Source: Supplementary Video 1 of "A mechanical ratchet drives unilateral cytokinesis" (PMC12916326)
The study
The authors film the very large cells of early zebrafish (Danio rerio) embryos, which divide with a contractile actin band that has loose ends instead of a closed ring. They combine live imaging with laser cutting, drugs acting on microtubules or the cell cycle, and measurements of cytoplasm mechanics.

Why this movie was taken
It is part of the basic description of the first cell division, seen from the top at high magnification. No laser cut or drug is mentioned for it. Left panel: actin, labelled with utrophin-mCherry (grey). Middle: microtubules, labelled with EGFP-DCX (grey). Right: merge, with actin in orange and microtubules in grey. The matching figure shows maximum intensity projections of confocal stacks; this is probably true here too. The movie opens with a title card. A clock in minutes is printed and reads 8 min at the end; its zero point and the frame interval are not stated. Scale bar 50 µm.

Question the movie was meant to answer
How are actin and microtubules arranged while the contractile band forms, and how does this change over time?

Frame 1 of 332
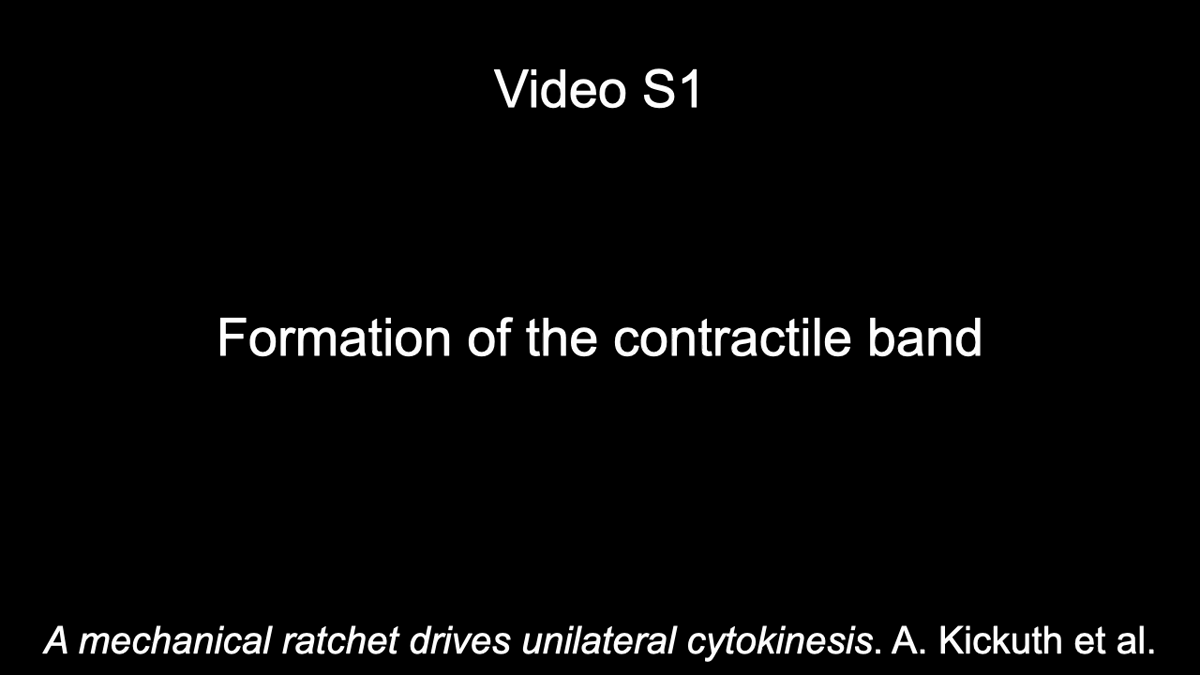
The one-cell zebrafish embryo is a blastodisc several hundred micrometres wide sitting on a large yolk, and yolk keeps its first division from being wrapped by a closed ring. Instead, actin and myosin gather at the cortex at the animal pole as a band with two free ends, which lengthens across the surface and cuts down toward the yolk. In other large embryonic cells, microtubule asters grow out from the spindle poles after anaphase, meet midway between the separated chromosomes, and direct local RhoA activation there, so that formins build filaments and myosin II pulls on them. The asters also fill the cytoplasm and can stiffen it, so they may both position the band and give it something to pull against. A band without closed ends needs such anchorage along its length, because its tension would otherwise simply draw the ends inward.

Here utrophin-mCherry will report filamentous actin and EGFP-DCX microtubules, in an embryo with no stated cut or drug, so we can ask whether the asters arrange themselves before, with or after the band. This frame is only the title card, announcing band formation; no cell is shown, so the division stage cannot yet be judged.

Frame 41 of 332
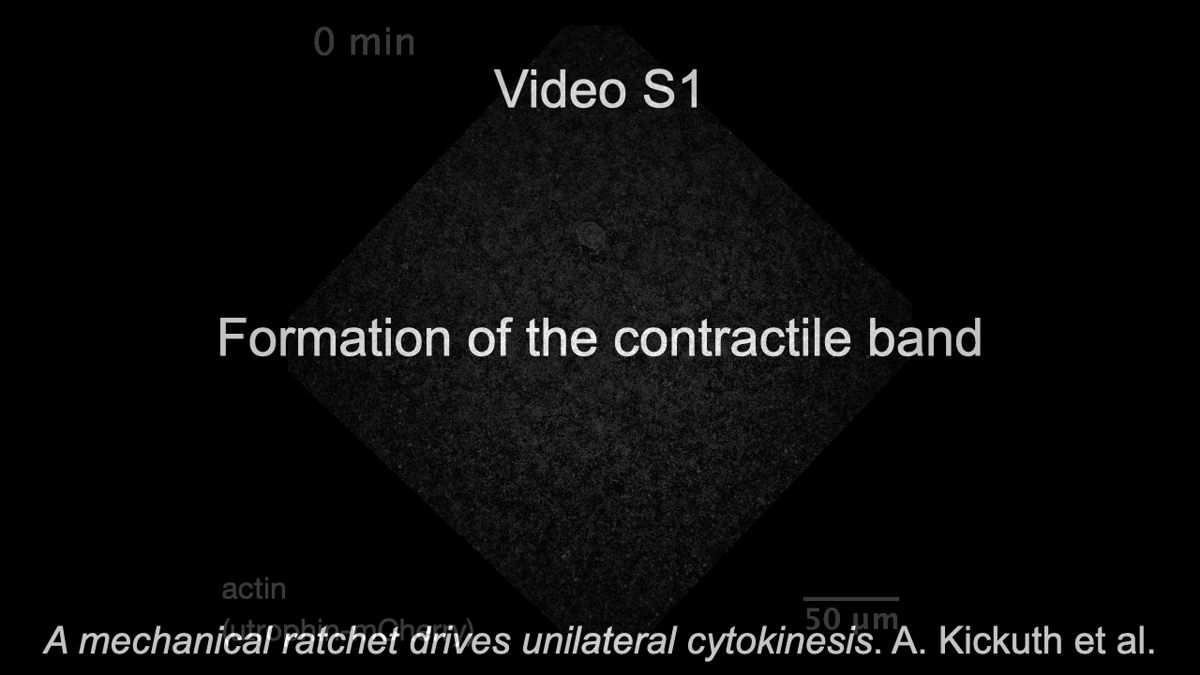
At the movie's 0 min, the zygote's cortex has not yet gathered actin into a band. Utrophin-mCherry shows a fine, mottled actin signal spread fairly evenly over the part of the blastodisc in view, with no line of enrichment or aligned bundles. The brightening is only the title fading into the recording, so it does not report actin assembly, and faint local differences cannot be trusted yet.

An even cortex is what one would expect before a local RhoA zone has switched on formins and myosin II along the future division plane. The signal that picks out that plane has therefore probably not reached the cortex, or has not yet acted on it. Microtubules cannot be read here, so whether the asters are already in place stays open.

One compact, slightly actin-richer body about 15 µm across sits on this cortex. It may be a polar body, which in zebrafish lies near the animal pole, but this frame cannot confirm that.

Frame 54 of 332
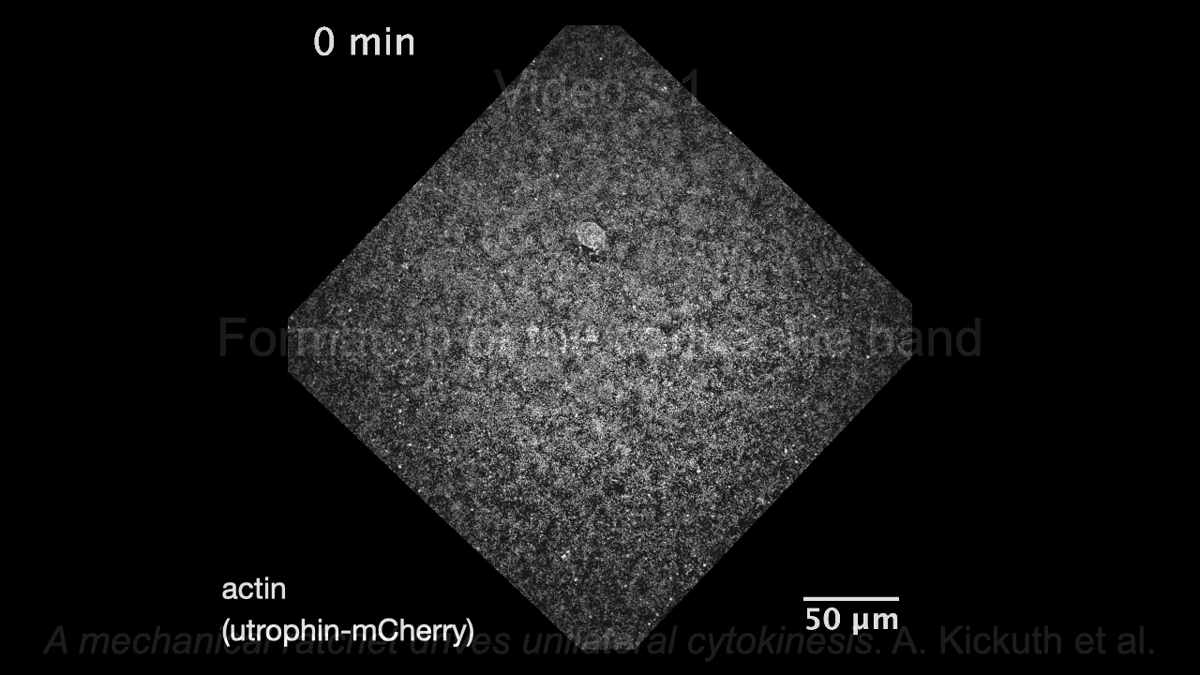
The cell has not advanced: the clock still reads 0 min and the actin pattern stays the same as the title clears, so this remains the starting state of the cortex. Seen at full contrast, utrophin-mCherry marks dense puncta and small patches; no long or aligned filaments can be made out. Work on fish eggs describes actin-supported microridges on the surface as well as a cortical layer beneath, and a projection could merge both into this speckle.

Actin is somewhat stronger in the middle of the field and on the side away from the small rounded body, but this broad gradient has no line or edge to suggest an early band, and the curved dome or uneven illumination could produce it. The small rounded body now shows an actin-rich outline and internal spots, which fits a polar body better than a cortical patch, though no DNA marker confirms it. Microtubules are not displayed here.

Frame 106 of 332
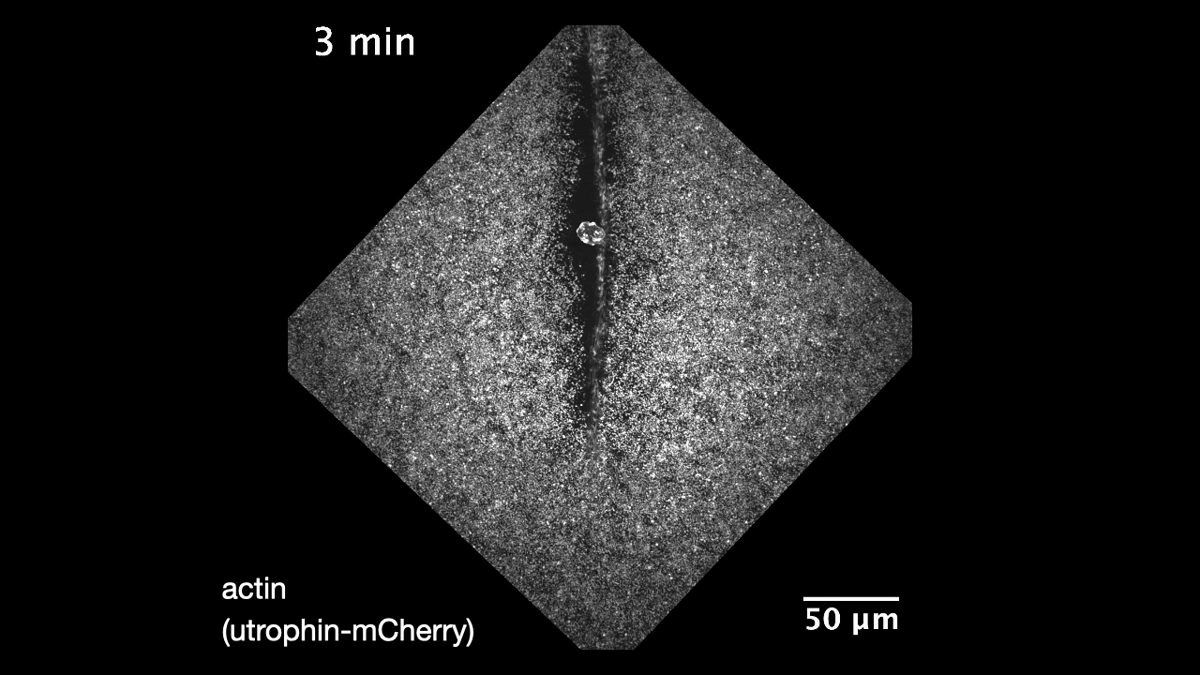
The zygote has begun its first cleavage: within about a minute of the even starting state, its cortex opens a faint line some 80 µm long and 8 µm wide through the presumed polar body, poor in actin puncta and edged by richer actin. By 2 min a thin actin band runs along this line and lengthens across the animal pole. Its visible free end advances roughly 45 µm between the 1 and 2 min labels and less by 3 min, while the other end leaves the view. The polar body hardly moves, so the band probably lengthens by recruiting cortex at its tip, as expected if active RhoA spreads outward, rather than by the whole band sliding. Microtubules are still not shown, so an aster signal remains a guess.

Beside the band, a strip free of actin puncta opens and widens, mainly on the polar-body side, bordered by sparser, brighter puncta. The band itself stays sharp within the strip and its tip runs ahead of it, so the cortex has probably lost or rearranged its surface actin there after the band formed; a shallow furrow carrying the strip below the imaged depth could add to this. The earlier broad gradient did not foreshadow the band.

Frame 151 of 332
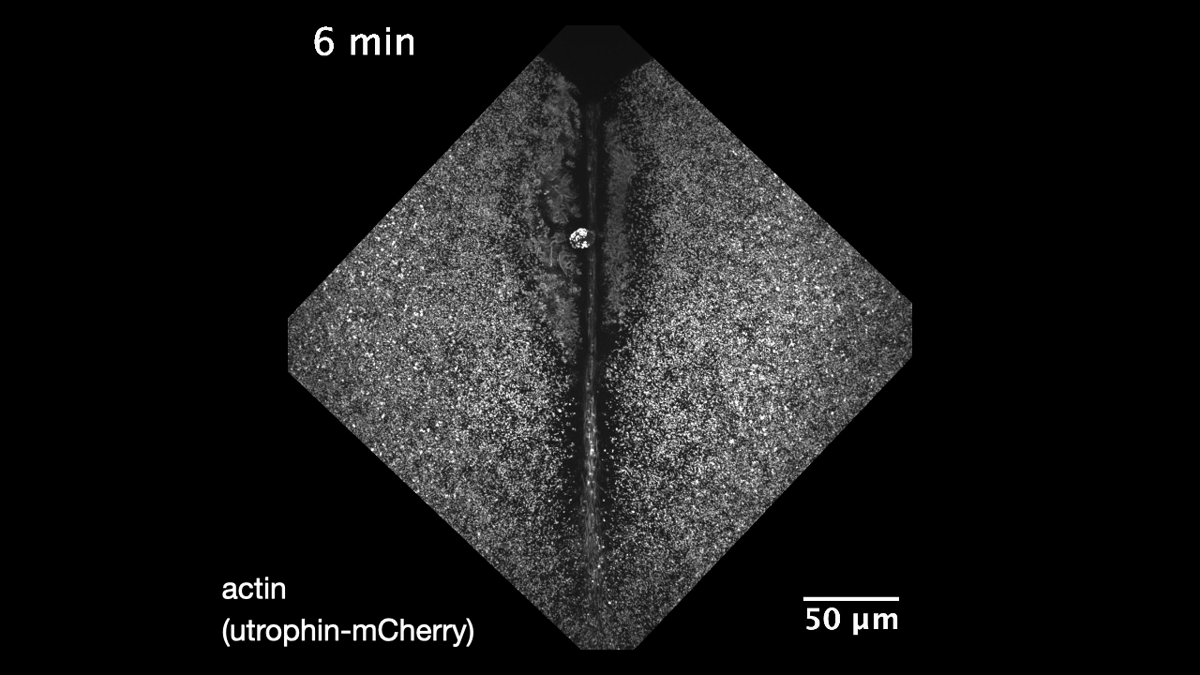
The zygote keeps extending its contractile band: between 3 and 6 min the free end advances about 60 µm if its faint leading filaments are followed, unevenly, while the slight bend straightens, as expected if the band is under tension. Utrophin-mCherry now resolves lengthwise streaks, so the actin is probably bundled along the pulling axis. The younger part brightens, but the older part near the presumed polar body dims, through actin loss or sinking.

The puncta-free strip now flanks the band on both sides, equally clear on each. The band stays visible within it, which again suggests that the cortex beside it has lost or shifted its puncta rather than only sunk.

Next to the older band, diffuse actin with curled filaments fills this zone, first on the polar-body side from 4–5 min, then on both by 6 min. It could be newly assembled cortex, perhaps related to the pericleavage actin known in zebrafish, or deeper furrow walls. Microtubules are still not shown.

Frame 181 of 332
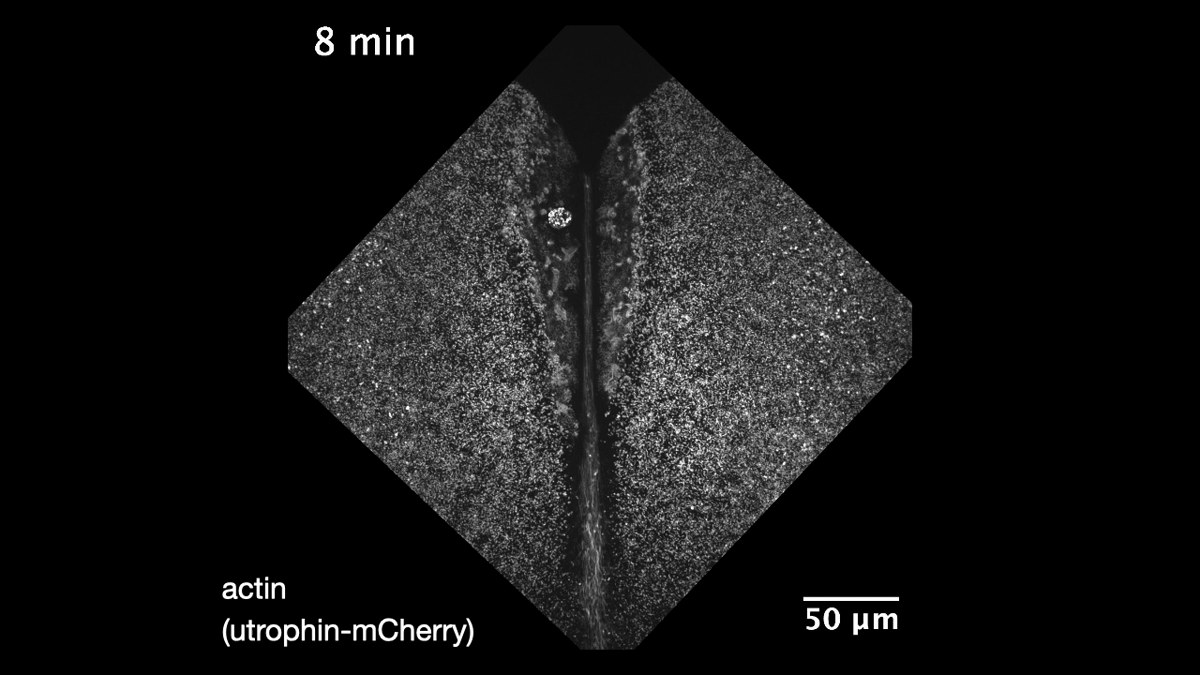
The zygote's band is now maturing from its older part outward while its tip keeps growing. By 8 min the tip has left the view, at least 25–30 µm further on. Behind it, the actin-rich stretch shifts toward the tip, where loose lengthwise filaments are seen, and the band dims and thins where it was bright at 6 min.

The zone of diffuse actin flanking the older band follows at about 20 µm per minute, so the cortex beside each stretch probably changes a set time after the band forms there. Older parts of this zone break into patches, mostly along the outer border, as actin disassembles or is rearranged.

At the older end, a dark V-shaped notch swallows about 37 µm of band, probably because the furrow has sunk below the imaged depth, which likely adds to the dimming there. The presumed polar body moves about 9 µm away from the band, which could reflect new surface added between them, though it may simply drift. Microtubules are still not shown.

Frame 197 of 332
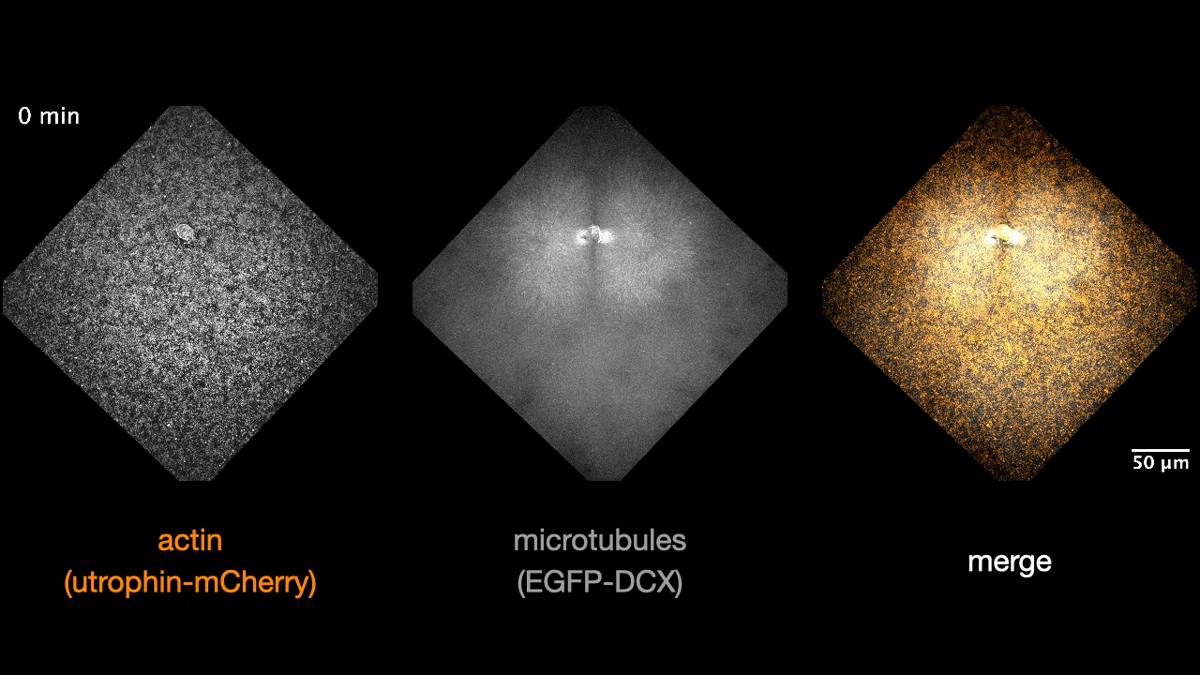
The zygote's microtubules have marked the division plane before its cortex shows any band. The recording restarts at 0 min in the same cell, now with EGFP-DCX: two large arrays with radiating fibres lie side by side, together about 170 µm across, while utrophin-mCherry still shows only speckle. Between them a straight DCX-poor line passes the presumed polar body, close to where the band later starts.

These are probably the two asters, already in contact. In frog eggs, Aurora B clears microtubules at such a boundary, bundles there recruit active RhoA, and Prc1 and Kif4A help organise it [PMC12516129]; zebrafish embryos with mutant Aurora B clear this zone late and never in distal cortex [PMC2686166]. I therefore favour a plane already chosen but actin not yet responding, although order alone does not prove cause.

Two intense DCX bodies about 22 µm apart sit on either side of the boundary under the polar body, within the asters. They are probably the two halves of the late-anaphase spindle midzone, since in another embryo of this study a bright spindle stalk joins the young asters and splits at the same gap. The spindle may therefore add its own signal in this central cortex. Farther along the band's later path, DCX is diffuse, without clear rays or boundary. If asters guide the tip, their boundary should extend ahead of it.

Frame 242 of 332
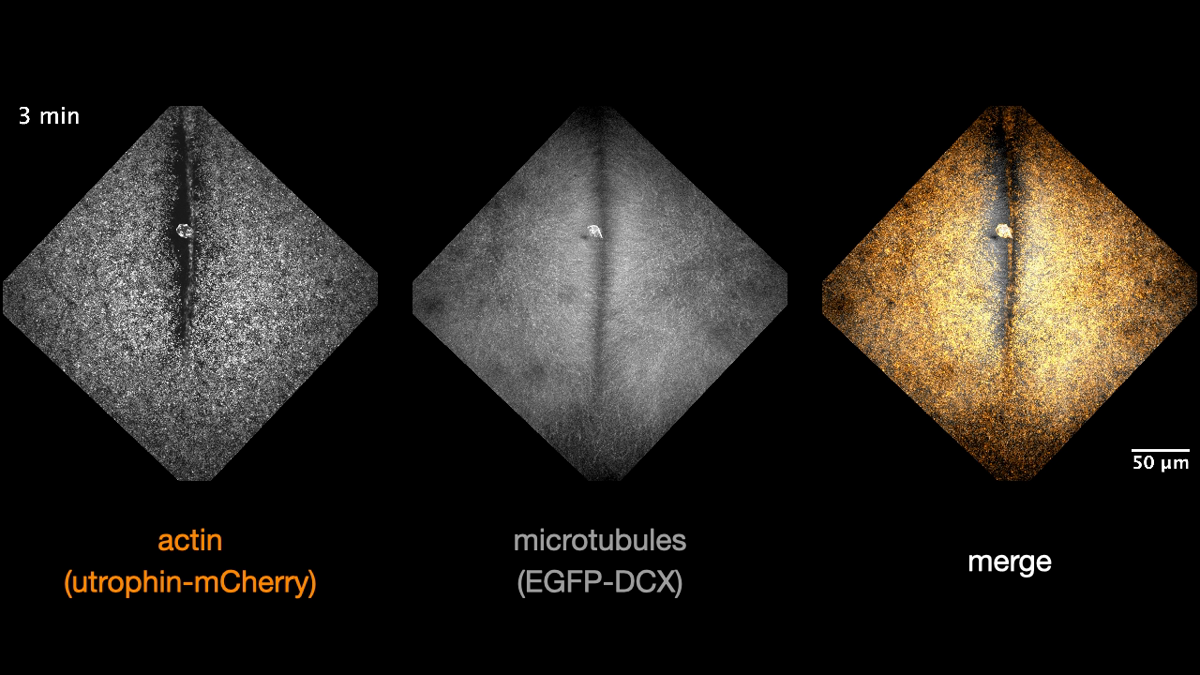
The zygote's two asters are extending the division plane across the animal pole, and the actin band follows them. By 1 min their fibres reach about 50 µm farther along the band's later path, while utrophin-mCherry shows only a short, faint line through the polar body. The DCX-poor boundary lengthens with them; at 3 min it runs some 30–50 µm past the clearly actin-rich band, which lies along it. This is the lead I predicted if asters guide the tip. Probably each newly formed stretch of boundary locally activates RhoA and the cortex responds one to two minutes later, though a shared upstream cell-cycle signal could produce the same order.

The puncta-free strip, wider on the polar-body side of the band, still contains DCX signal. Microtubules therefore persist beneath it, which favours surface-actin clearance over simple sinking, although a projection may include deeper fibres. The intense DCX bodies flanking the polar body are gone by 1 min, while the asters grow on, as expected if the spindle midzone is being dismantled. In zebrafish, spindle and aster signals overlap in the central cortex but distal cortex depends on the asters [PMC2686166], which would suit a band that starts here and then follows the aster boundary outward.

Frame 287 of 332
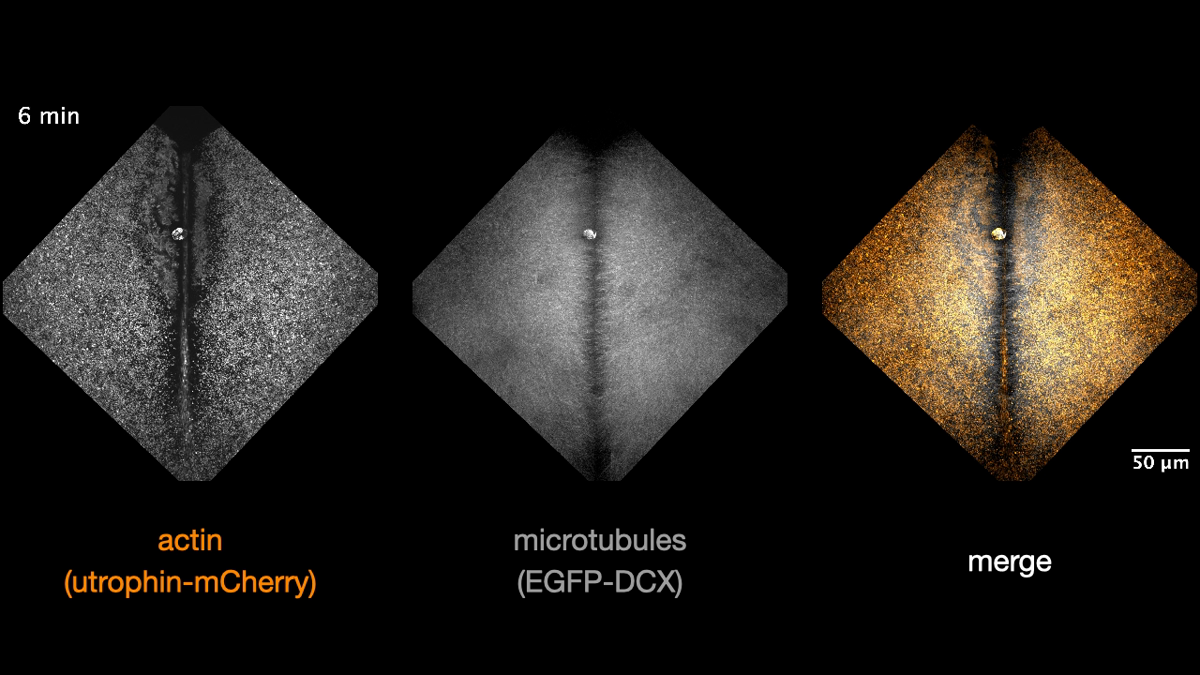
The zygote's asters now border the band with microtubules running roughly perpendicular to it. Between 3 and 6 min the DCX-poor boundary widens and its edges become a comb of short fibres, clearest beside the older band, while the actin band lengthens within the gap. Earlier work on zebrafish describes a furrow microtubule array with this orientation, linked to later membrane delivery; this is probably its beginning. Such fibres could also couple the band sideways to the aster-filled cytoplasm, but these frames cannot show load-bearing.

The boundary nears the edge of view by 4 min, still ahead of the clearly actin-rich tip, so its lead persists but soon cannot be measured.

DCX persists through much of the diffuse-actin zone, so puncta loss there again looks like surface remodelling. At the older end, both markers disappear together in the opening notch, which supports furrow sinking there rather than selective actin disassembly.

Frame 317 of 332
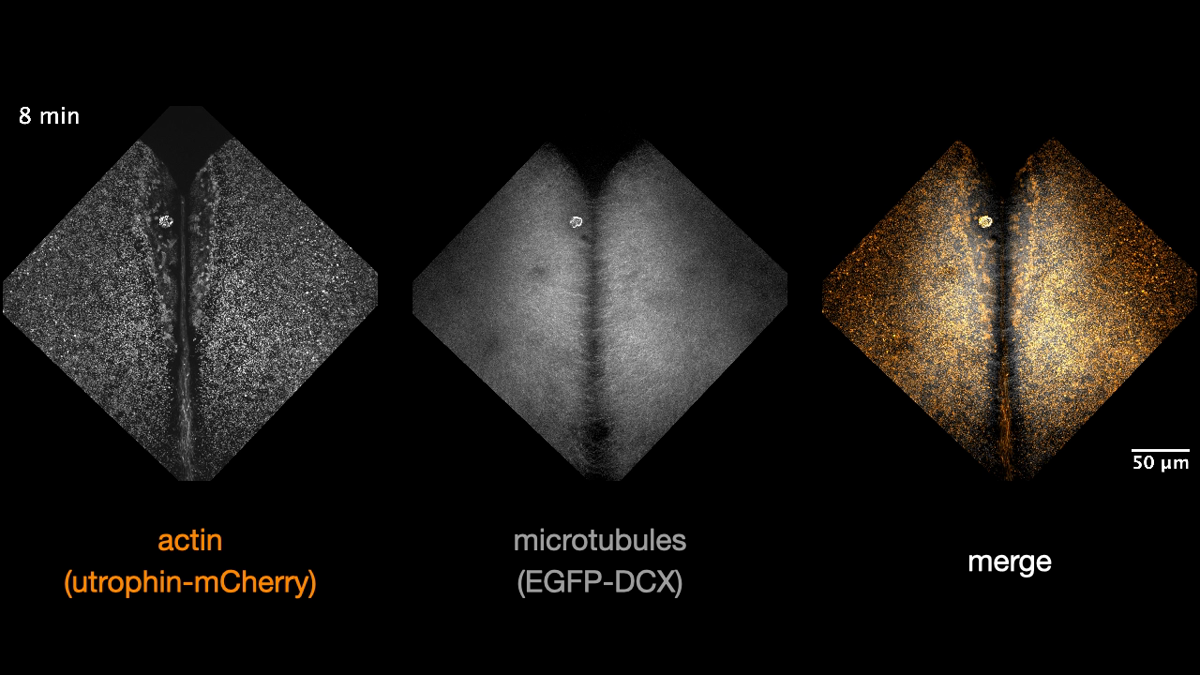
The zygote's furrow is maturing from its older end, and its transverse microtubules now run along the whole visible gap. Between 6 and 8 min, fine DCX fibres perpendicular to the plane, first distinct beside the older band, also become clear at both ends of the gap, including beside the younger, actin-rich stretch. The furrow microtubule array therefore probably assembles in the same older-to-younger order as the actin changes, although a projection could instead superimpose fibres at another depth in the sinking furrow. The fibres do not refill the gap: DCX at its centre stays at about half the level on either side, so the asters remain separated while the array forms.

The notch advances about 40 µm, again taking both markers with it, so furrow ingression follows the tip with a delay of several minutes. The presumed polar body now sits beside the gap rather than at its edge.

Loose, lengthwise actin filaments in the younger stretch have microtubules on either side. This arrangement would suit sideways anchorage, but testing it needs the cuts or drugs absent here.

